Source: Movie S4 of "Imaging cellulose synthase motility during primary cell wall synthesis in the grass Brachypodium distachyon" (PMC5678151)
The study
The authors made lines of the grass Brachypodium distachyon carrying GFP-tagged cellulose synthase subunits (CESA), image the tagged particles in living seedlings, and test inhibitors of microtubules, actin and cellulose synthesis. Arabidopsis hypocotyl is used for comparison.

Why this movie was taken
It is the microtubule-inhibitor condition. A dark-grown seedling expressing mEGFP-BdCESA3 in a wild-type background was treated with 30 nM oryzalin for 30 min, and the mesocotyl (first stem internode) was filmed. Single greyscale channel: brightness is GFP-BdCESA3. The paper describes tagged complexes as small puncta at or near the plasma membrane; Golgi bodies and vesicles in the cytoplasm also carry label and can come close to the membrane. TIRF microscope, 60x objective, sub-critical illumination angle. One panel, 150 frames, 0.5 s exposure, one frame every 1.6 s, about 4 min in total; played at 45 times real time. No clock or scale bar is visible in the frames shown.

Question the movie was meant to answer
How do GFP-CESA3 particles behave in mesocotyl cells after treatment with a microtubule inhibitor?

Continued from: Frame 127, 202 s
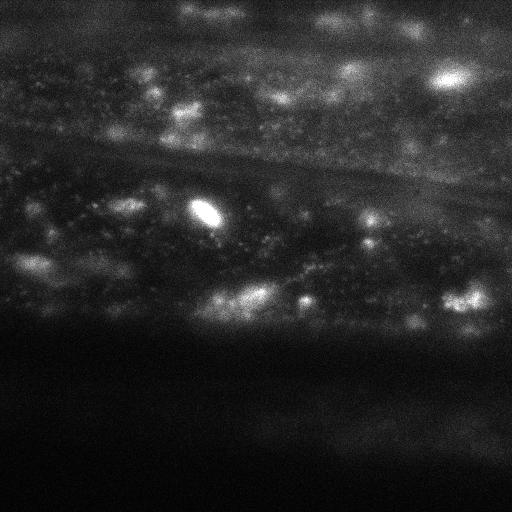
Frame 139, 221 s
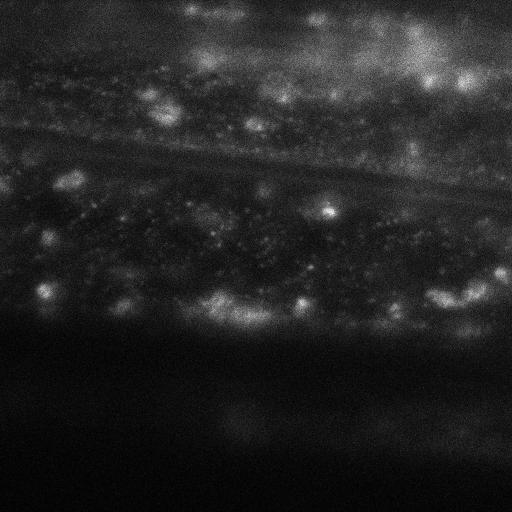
The sparser cell brings its fast carrier almost to a halt, then withdraws it from the membrane region. The exceptionally bright body creeps toward the near end beside the shared wall, reaches its elongated neighbour by 208 s and is only haze by 211 s. The neighbour persists, so the bright body probably sank, though this does not settle whether it is Golgi or a plastid. Bright cargo enters at the near end by 208 s and separates by 213 s: one body parks toward the outer edge, while the other runs inward and fades by 216 s. The stacked pair shifts along the cell and closes into one outline by 208 s, which shows overlap rather than fusion.

Below the elongated body, a thin oblique row of puncta persists, roughly parallel to the row near mid-cell, which remains traceable until 218 s. The near-end row is a path of motion: one punctum has glided steadily along it since the start, by about three of its own widths. Shared orientation makes chance less likely and suits surviving microtubules or older tracks, but neither is labelled.

In the denser cell, shared-wall compartments clear by 211 s and side-wall puncta remain, while far-wall streaming surges again by 221 s.

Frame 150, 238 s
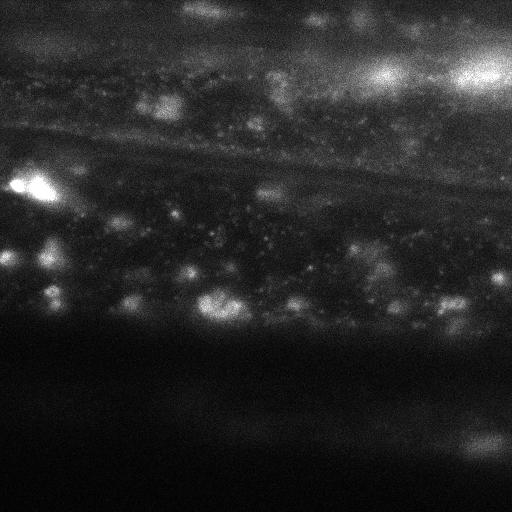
The sparser cell ends the movie by sending a convoy of CESA3 compartments toward its near end. Absent at 224 s, it appears near mid-cell by 227 s as two very bright bodies, then opens into at least five in file. It slows near 230 s, speeds up, reaches the elongated neighbour at 235 s and the edge of view by 238 s, where most lobes close into one saturated outline. Such an outline can therefore hide several organelles, which strengthens the grouped-Golgi reading at 202 s over a plastid. The convoy follows nearly the same corridor as that earlier body, so a shared, lasting actin bundle probably carries both.

The convoy's path crosses the orientation of the puncta rows, so this traffic does not explain them. The nearby row holds until 232 s, then glare hides it. The outer-edge cluster compacts but stays lobed.

In the denser cell, far-wall streaming surges again by 238 s. Both kinds of CESA3 motion survive 30 min of oryzalin. Over the four minutes membrane puncta glide steadily, in both directions along nearly straight paths, at about one punctum width per minute. That is close to the paper's untreated mesocotyl and about four times the apparent motion under DCB, so the complexes are probably still making cellulose.

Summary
Mesocotyl cells keep CESA3 in two pools. Puncta at or near the plasma membrane are probably cellulose synthase complexes making wall, while larger cytoplasmic bodies, probably mostly Golgi, carry the subunit below. After oryzalin both pools move, on very different timescales. From 0 s, puncta dot both cells, some in short rows. They seem fixed over a few seconds but glide steadily over minutes, about one punctum width per minute. The large bodies park, launch and stop independently, often crossing several body widths in seconds. Such runs resemble myosin-driven transport on actin in other plants.

In the denser cell, streaming pulses recur along the far side wall (40, 58-61, 109, 158, 221 and 238 s). In the sparser cell, bodies pass each other (45, 58 s), cluster and separate (66-91, 134-158 s), and finally run as a convoy (227-238 s). Lobed and ring-like outlines argue against fusion in most groups. By the end membrane puncta have lost about half their contrast, while the compartments remain bright.

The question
After 30 min in 30 nM oryzalin the complexes still glide. Individual puncta can be followed for a minute or more along nearly straight paths, with neighbours moving in opposite directions. Paths lie close to the long axis in the denser cell and about 35° from it in the sparser cell. Median speed is 3.4-3.7 pixels per minute, against 3.2 in the paper's untreated mesocotyl, 2.8 with latrunculin and about 0.9, near the measuring limit, with DCB, which blocks cellulose synthesis. Paths share a direction within each cell about as strongly as in the untreated one. So this treatment neither stops gliding, strips the complexes from the membrane nor visibly disorders their paths within 4 min. In Arabidopsis, complexes also keep moving when oryzalin removes all microtubules, only slightly more slowly (PMC6161165).

Cytoplasmic compartments also remain mobile, most plainly at 200-208 and 227-238 s. Microtubules are unlabelled and each condition is one movie, so small drug effects, or how many microtubules survive, cannot be judged.

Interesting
First, membrane puncta dim through the movie while compartments stay bright. Puncta contrast falls to about 50% here, but to about 25% in the untreated movie and lower still with DCB, so oryzalin need not be the cause. Bleaching of the slowly exchanged membrane pool is likeliest. Confidence is high in the dimming, moderate in bleaching. Varying light dose and FRAP would test it.

Second, puncta rows in the sparser cell share the direction of gliding, and one punctum travels about three widths along such a row. At 173 s compartments extend a point along the mid-cell row and retract, which resembles Golgi tail stretching that leaves CESA compartments on microtubules in Arabidopsis (PMC10656550). Surviving microtubules or older cellulose tracks could hold the rows. Confidence is moderate that rows are paths, low about what holds them. A tubulin marker with an oryzalin dose series would test this.

Third, the compartment pattern changes faster here than in the untreated movie: after 19 s its correlation is 0.38-0.47, against 0.64. Oryzalin has been reported to enhance Golgi motility in plants (PMC3402901), but focus depth or a different cell could explain it. Bodies still change place in the paper's latrunculin movie, so actin's role here rests on other work. Confidence is low. Labelled Golgi and actin in several seedlings would settle it.

